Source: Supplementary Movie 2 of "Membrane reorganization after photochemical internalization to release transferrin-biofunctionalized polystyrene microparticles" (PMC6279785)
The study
The authors load SKBR3 human breast cancer cells, which overexpress transferrin receptors, with fluorescent transferrin, either in solution or bound to polystyrene microparticles. They add a photosensitizer (AlPc) that generates reactive oxygen species under red light, and ask how this treatment affects endolysosomal membranes and their contents.

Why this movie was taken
It belongs to the set-up tests with soluble transferrin, without microparticles. Cells were incubated for 20 h with 20 µg/ml transferrin-Alexa Fluor 488 and 1 µg/ml AlPc, washed, kept 4 h in fresh medium, then irradiated for 30 s with red light (620–630 nm). Companion movies show 0 and 2 µg/ml AlPc. Single wide-field fluorescence view, shown in greyscale: bright signal is transferrin-Alexa 488 (green channel). The paper takes discrete dots in cells as endosomes or lysosomes containing transferrin. The paper compares 0 and 7 min after irradiation; the movie's exact span, frame interval and scale are not given.

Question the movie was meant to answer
Does the distribution of transferrin fluorescence in the cells change after irradiation with this photosensitizer dose and, if so, how and when?

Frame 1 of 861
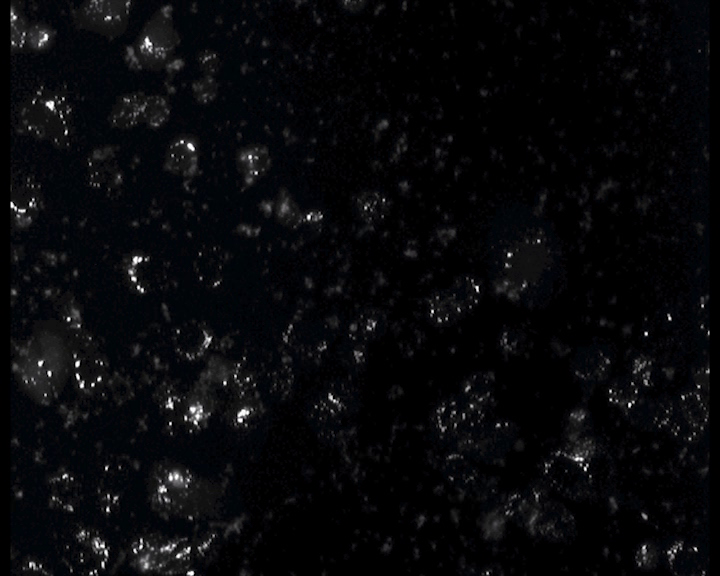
These SKBR3 cells hold transferrin-Alexa 488 inside membrane-bound endolysosomes, and most of those compartments look intact. Transferrin normally binds its receptor, enters through clathrin-coated pits, gives up its iron in mildly acidic endosomes and recycles to the surface within minutes. After 20 h of loading and a 4 h chase, much of the recycling pool has probably left, so the remaining dots are probably enriched in late endosomes and lysosomes.

The label sits in discrete puncta that form arcs and rings around dark centres, probably nuclei, with tight juxtanuclear clusters in some cells. The cytosol between puncta is nearly dark in most cells, so little transferrin is free there. A few cells, including a large one at the left edge, already show a diffuse haze along with dots, which could be earlier leakage, damaged cells, autofluorescence or out-of-focus label. Faint specks between cells are probably transferrin stuck to the substrate.

The experiment tests membrane integrity. Light-excited AlPc generates reactive oxygen species that act close to where they form, so photosensitizer in endolysosomal membranes should oxidize their lipids and proteins. If those membranes fail, puncta should fade as their cell's cytosol brightens; bleaching alone would dim dots without that gain.

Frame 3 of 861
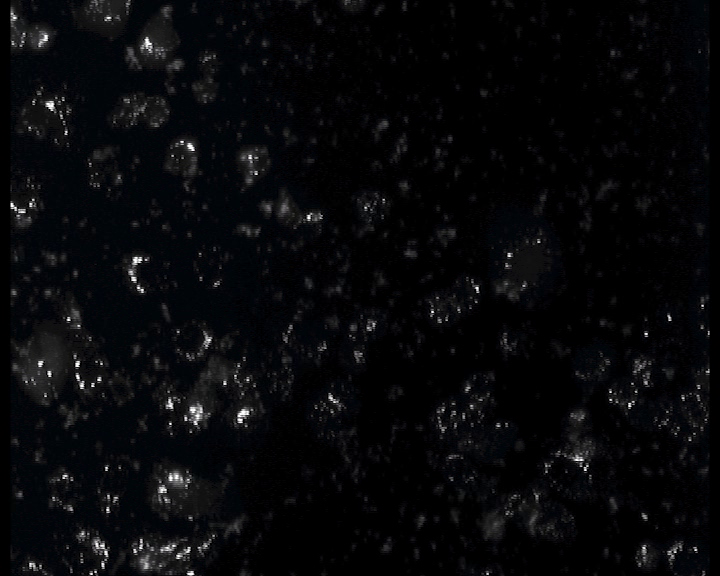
The endolysosomes still hold their transferrin, and no release is visible across these first frames. The same puncta sit in the same arcs, rings and juxtanuclear clusters, and the cytosol between them has not brightened in any cell, as it should if membranes were failing. The dots look slightly more broken up, but this happens across the whole field, including the specks between cells, so it is image coding rather than compartments fragmenting.

The cells that began with a diffuse haze, such as the large one at the left edge, keep it at about the same level, so that haze is a starting condition and not a response beginning now. Endolysosomes can move along microtubules within seconds, but the interval is too short, and its real length too uncertain, to say whether these are moving. The pair serves as a baseline, and cannot show whether the red light has been delivered yet.

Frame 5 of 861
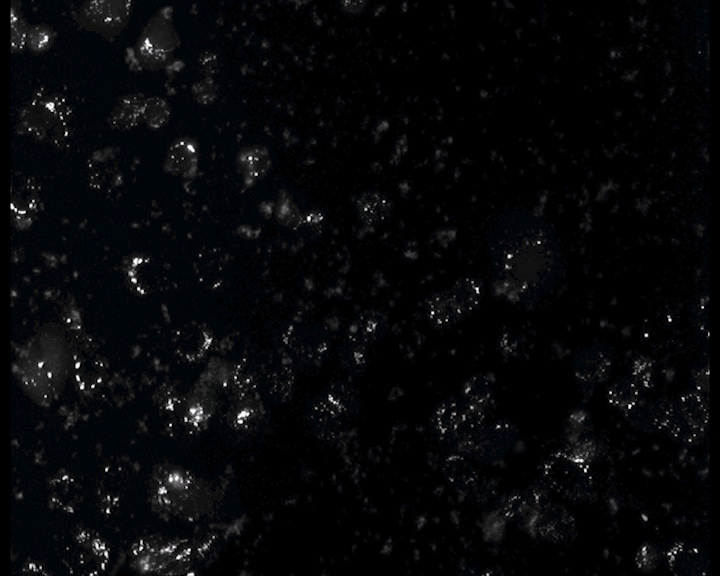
The endolysosomes remain intact and keep their transferrin, with no sign of release yet. In the cell beside the large hazy one, each punctum of the ring around the dark centre, probably the nucleus, holds its place. The arcs and juxtanuclear clusters elsewhere also persist, and the cytosol between them stays dark. The puncta look compact again across the whole field, which is sharper image coding and supports the earlier reading that the compartments had not fragmented.

The large hazy cell still carries distinct bright puncta within its diffuse signal, and neither has changed. Whatever produced that haze, some of its compartments still hold concentrated label, so any earlier leakage there was incomplete. Over this very short interval no compartment shows clear directed movement, so these positions can serve as the reference for judging later loss, compartment by compartment.

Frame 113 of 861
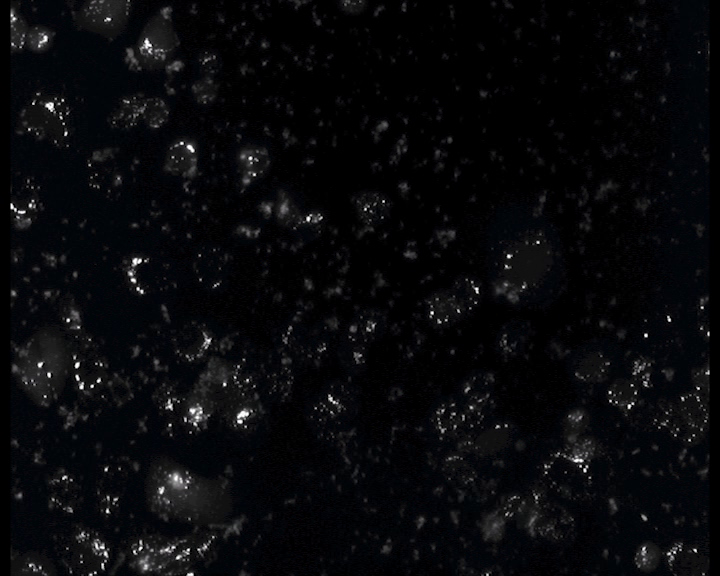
Endolysosomes in a minority of cells have probably begun leaking transferrin, or labelled fragments of it, into the cytosol. A smooth, cell-shaped glow builds gradually beside the bright juxtanuclear cluster of a cell at the lower left. Later a similar glow fills the interior of several cells at the right, including an oval cell that was almost invisible before. The specks between cells also brighten, but only by about 15%, whereas the interiors of these right-hand cells rise roughly two- to three-fold. A whole-field focus or exposure change is therefore not enough, though image coding and the dark display floor may exaggerate how abruptly the faintest glows appear.

Most puncta remain, so release is partial: probably only some compartments have failed, or their membranes are becoming permeable without emptying. Oxidation by light-excited AlPc would explain this, but the irradiation itself is not visible, and rising autofluorescence remains possible. The glow covers areas that were dark, probably nuclei; small degradation fragments could enter them, but wide-field light from surrounding cytosol would look the same. The cell with the bright crescent stays dark inside, so cells differ in timing or susceptibility.

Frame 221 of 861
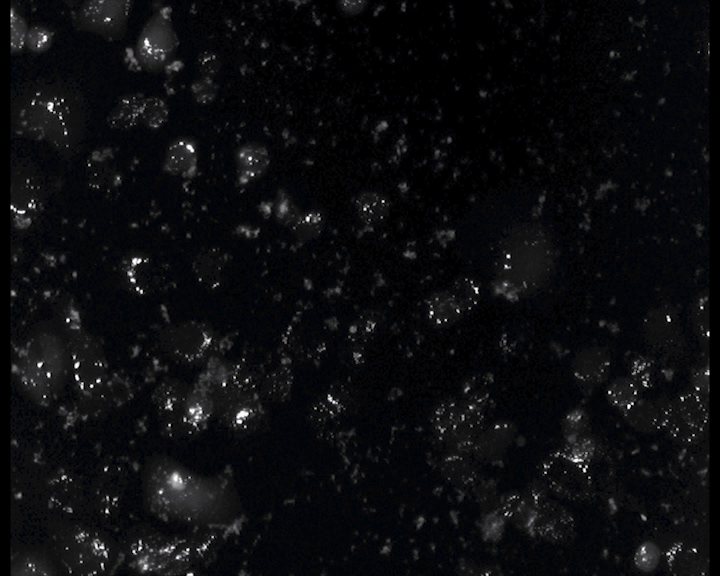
Transferrin release is spreading to more cells, and in some it now comes with loss of puncta, as expected if individual endolysosomes fail and empty into the cytosol. In the cell at the far right, one of two bright puncta disappears as a faint cell-shaped haze develops. The large cell at centre right loses puncta from one side of its glowing interior, and the glowing lower-left cell brightens while several puncta around its cluster fade. This pairing makes autofluorescence or bleaching alone less likely, although compartments leaving focus could explain some losses.

Cells respond at different times: the cell above the bright clusters fills early in the interval, the upper-left cell only toward its end. Differences in AlPc loading or antioxidant capacity could explain this. The ring cell beside the large hazy one also gains haze but keeps most puncta, so release remains partial. The crescent cell still shows no clear leakage.

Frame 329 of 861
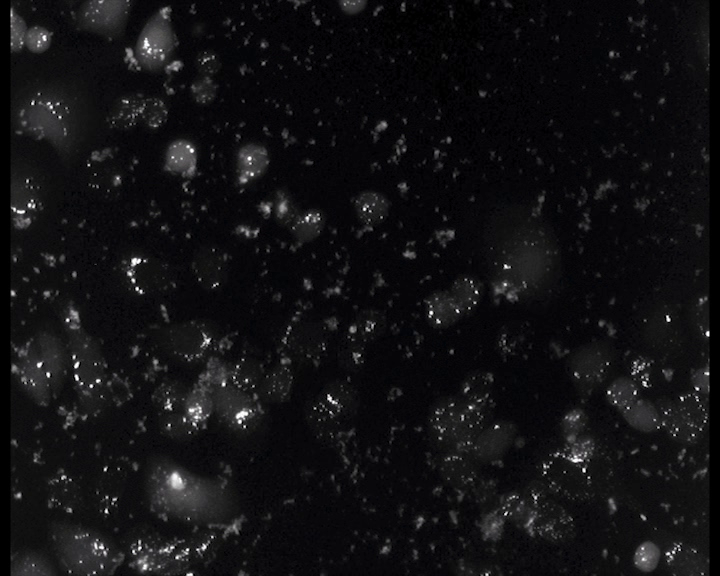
Leakage of transferrin from endolysosomes is now widespread, and the rounded cell at the upper left shows it well. Its interior brightens about three-fold through the interval while the bright puncta along its rim shrink, leaving smaller dots in a nearly even glow. The large upper-left cell follows a similar course. At the right, one bright compartment at the border between two touching cells vanishes within a few frames, and the lower, oval cell fills with smooth glow at the same time, so a single rupture can probably label much of a cell. Its rounder partner and the paired centre cells fill more gradually and keep many dots, so compartments within one cell probably fail separately. The large centre-right cell likewise loses one of its two bright lateral puncta abruptly while the adjacent one persists.

The glow stays largely within cell outlines, suggesting that plasma membranes still retain the label. Release could also relieve self-quenching of crowded Alexa 488, so the gain in glow need not equal the transferrin lost from puncta. A pH change is a weaker explanation, because this dye is largely insensitive to endolysosomal pH.

The crescent cell still holds its puncta with little interior signal, so it remains strikingly resistant or delayed.

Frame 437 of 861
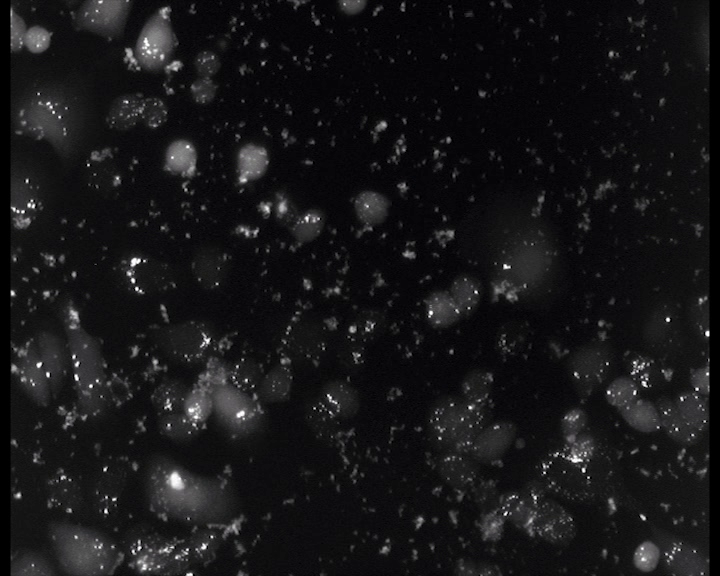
Endolysosomal failure is now approaching completion in several cells. The rounded cell right of the upper-left pair loses its puncta one or a few at a time through the second half of the interval as its interior brightens, ending with one main dot in an even glow. The right-hand member of that pair loses its bright central punctum late and abruptly, as expected if single compartments rupture rather than all seeping together. A cell at the bottom-left edge exchanges much of its punctate cluster for glow over the same period, whereas the compact juxtanuclear mass of the filled cell above it stays. The paired centre cells nearly double their glow but keep many rim dots.

The ring cell fills further but keeps bright puncta, and the crescent cell still shows no clear release. Substrate specks are brightening rather than fading, so bleaching or focus drift cannot readily explain these losses.

If the 30 s red exposure has ended, which the frames cannot show, continued failure could reflect spreading lipid peroxidation, which is thought to drive delayed endocytic vesicle rupture in other photosensitized cells (PMC7073817), or osmotic swelling of damaged compartments; weak AlPc excitation by the imaging light could also contribute. Cell outlines stay stable and retain the glow, so plasma membranes probably remain largely intact.

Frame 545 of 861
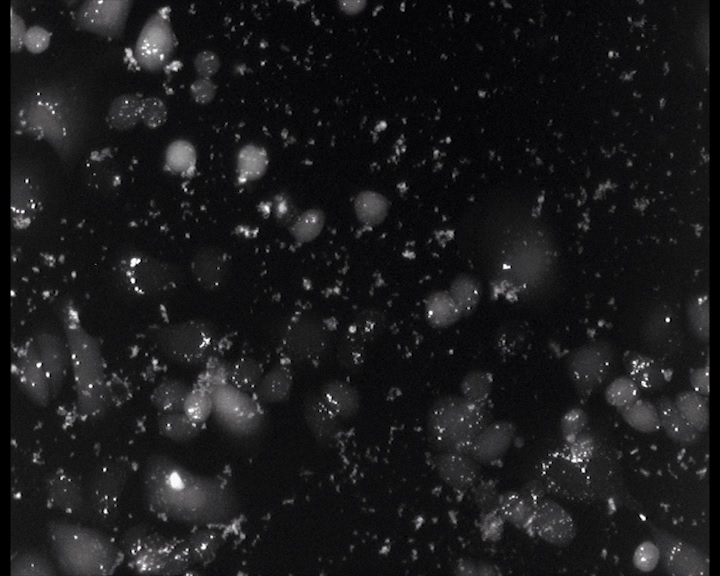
Endolysosomal failure is now reaching late-responding cells. The crescent cell, earlier the clearest holdout, gains a faint glow beside its crescent while keeping most bright puncta. This favours delayed or weaker release over full resistance, although some compartments still hold. A right-hand cell packed with clustered bright puncta behaves similarly: its interior glow doubles although nearly all its puncta stay.

Elsewhere the kinetics differ. A cell at the far right edge, previously visible mainly as puncta, loses one very bright punctum and fills with glow within the same few frames mid-interval, so one heavily loaded compartment probably supplied most of that signal. The rounded cell right of the upper-left pair loses most of its main remaining dot late, leaving a nearly even glow, and a cell at the lower right exchanges many dots for glow. The large bright cell at lower left also loses a prominent punctum late.

Substrate specks keep brightening, so bleaching cannot explain these selective losses. Different AlPc loads or membrane repair capacities could set each compartment's delay. The stretched cell with the bright network at lower right keeps many puncta despite faint haze, while filled cells retain their glow, so released label is still not visibly escaping.

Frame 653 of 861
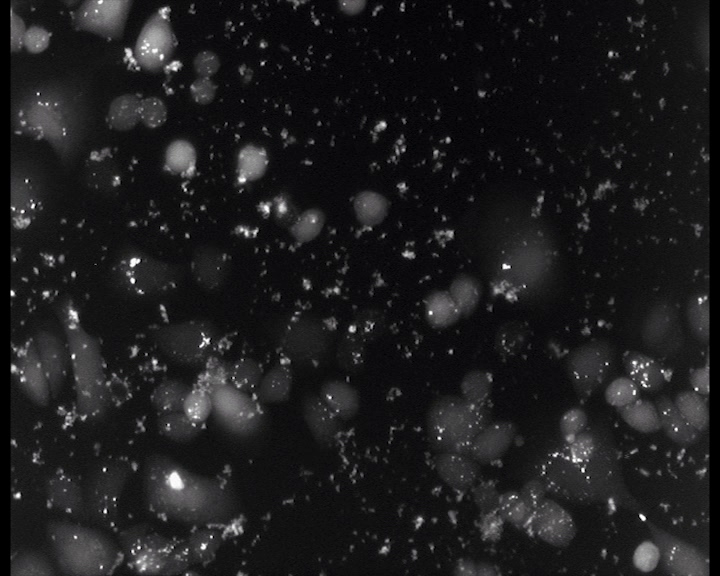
Single endolysosomes are again seen failing outright. The far-right cell that lost one of its two bright puncta early keeps the other almost throughout, then loses it abruptly at the end as its interior brightens. One heavily loaded compartment therefore seems able to label a whole cell, probably because its contents spread quickly through the cytosol and escape self-quenching. In the large cell at the left edge that was hazy from the start, the most prominent puncta vanish almost together near the end, so many of its compartments had stayed intact despite that haze. Abrupt rupture of this kind has been reported for other photosensitized endocytic vesicles (PMC7073817).

Late responders also progress. The crescent cell loses part of its crescent and its interior glow strengthens, confirming delay rather than resistance. The right-hand cell with clustered puncta keeps them while its interior fills further. The stretched cell with the bright network fills gradually, revealing its body and tapering process, yet much of the network persists. The cells at lower centre gradually trade part of their punctate cluster for smooth glow.

These staggered losses fit each membrane reaching its own damage threshold, probably set by AlPc load and oxidation. Cells keep their outlines and glow, so gross plasma-membrane rupture is not evident.

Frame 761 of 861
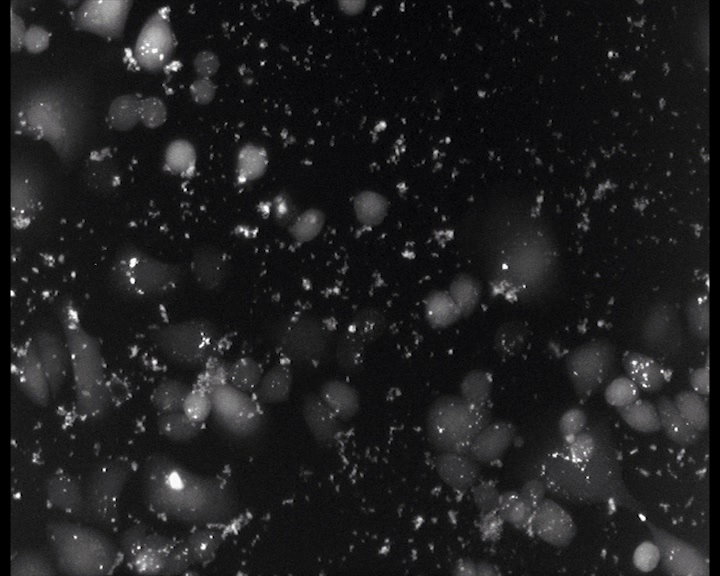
Remaining endolysosomes keep failing in slow responders, while cells that filled earlier are nearly steady. A large cell near the top of the left edge, already filled with glow, loses about half of its remaining bright puncta, several of them abruptly in the second half of the interval, and its haze becomes smoother and stronger. The left-edge cell just below it makes a similar exchange late. The originally hazy left-edge cell, by contrast, hardly changes, as expected once its large compartments have emptied. The crescent cell keeps only part of its crescent as its interior brightens.

At lower right, an oval cell gradually loses many of its small dots from an already bright interior. The stretched cell beside it thins its network but does not empty it.

The rounded upper cells hold their glow with little further gain, as expected once releasable label is nearly exhausted and plasma membranes still retain it. The right-hand cell with clustered bright puncta keeps nearly all of them, yet its interior glow rises by about a third more, so it is leaking slowly or from few compartments rather than holding out. The compact bright mass in a filled lower-left cell persists. Such retained signal may be less oxidized compartments, poorly soluble aggregates or surface-bound label; the frames cannot distinguish them.

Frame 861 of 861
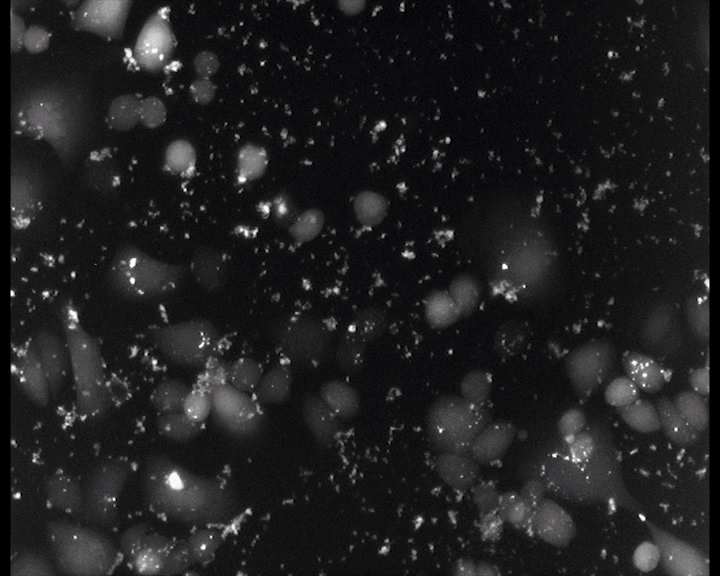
Endolysosomal failure continues to the last frame, but now mainly in a few slow responders. The crescent cell's interior brightens further while a few bright puncta remain of its crescent. The cell below it keeps a bright punctate cluster for most of the interval, then loses much of it near the end as its body brightens. Near the lower left, a slowly filling cell loses one bright, isolated punctum abruptly while its other puncta persist, again suggesting that each compartment fails separately. A cell at the bottom edge also exchanges part of its cluster for glow.

The right-hand cell with clustered puncta gains still more interior glow although most of its puncta remain, so release and retention coexist in one cell. The compact bright mass shows no visible loss. Cells that filled earlier keep their outlines and most of their glow; the rounded upper cells dim by only about 5%, which could be bleaching or slight loss of label.

Overall, transferrin label shifts from puncta to diffuse cell signal, asynchronously and incompletely. This fits photochemical membrane damage. The companion movie without AlPc shows puncta dimming without widespread filling of cells, which supports dependence on AlPc, although it is one field with unknown timing.

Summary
SKBR3 cells take up transferrin-Alexa 488 through its receptor, and after 20 h of loading and a 4 h chase the remaining label is held mostly in endolysosomes. At frame 1 it sits in puncta around dark cell interiors, with haze in only a few cells, and frames 1–5 show no change. By frame 113 a diffuse glow fills a minority of cells. By frame 221 some cells also lose puncta, and by 329 leakage is widespread. Between 329 and 653 many cells become almost evenly bright, often as puncta vanish one or a few at a time. Slow responders, including the crescent cell and a right-hand cell with clustered puncta, continue to fill until 861, while early cells keep most of their glow and their outlines.

This fits AlPc-generated reactive oxygen species permeabilizing membranes compartment by compartment, probably helped by relief of self-quenching. Real times cannot be assigned, because neither the frame interval nor the moment of irradiation is known.

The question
The movie answers partly. Transferrin clearly redistributes from puncta to diffuse cell-wide signal: compare frame 1 with 653 and 861, with onset visible by 113 and spread by 329. The area with diffuse glow grows from about 7% to 23% of the field. The change is gradual across the population, asynchronous between cells and incomplete, since some puncta persist at 861.

Two companions support a role for AlPc. Without it, glow area does not grow (about 7% to 5%) and puncta mostly dim, as bleaching would cause; with 2 µg/ml it grows from about 3% to 28%. Each is a single field of unknown timing.

The size of the glow needs caution. Substrate specks brighten steadily about three-fold without changing width, so focus is not the cause; many surviving puncta do the same. Illumination, display scaling or relief of quenching by AlPc could explain this. Many cell interiors gain far more, five- to fifteen-fold, but the originally hazy cells do not clearly exceed the field-wide rise. None of this explains puncta disappearing at different times in neighbouring cells.

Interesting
First, individual compartments fail separately and often abruptly, and neighbouring cells differ widely in delay. In three right-hand cells, loss of one very bright punctum coincides with filling of the cell (about frames 260, 475 and 650). Each membrane may have its own damage threshold, set by AlPc load or repair. I am confident of the asynchrony, but not of its cause. Imaging AlPc and transferrin together, with a galectin-3 damage reporter, would test whether load predicts delay.

Second, the glow appears to cover nuclear regions. Intact transferrin, about 80 kDa, lies above the roughly 40 kDa usually given for passive nuclear entry (PMC6764801), so small labelled fragments may be released, or nuclear pores or envelopes may be altered. Confidence is low, because wide-field light from cytosol above and below looks similar. Confocal imaging with a nuclear stain, plus gel analysis of the label, would help.

Third, the clustered right-hand cell fills with glow yet keeps most of its puncta to frame 861, and a compact mass in a filled lower-left cell also persists. These could be resistant compartments beside leaky ones, insoluble aggregates or surface label. Persistence is clear, identity unknown; LAMP1 labelling and a surface-quenching antibody could distinguish these.

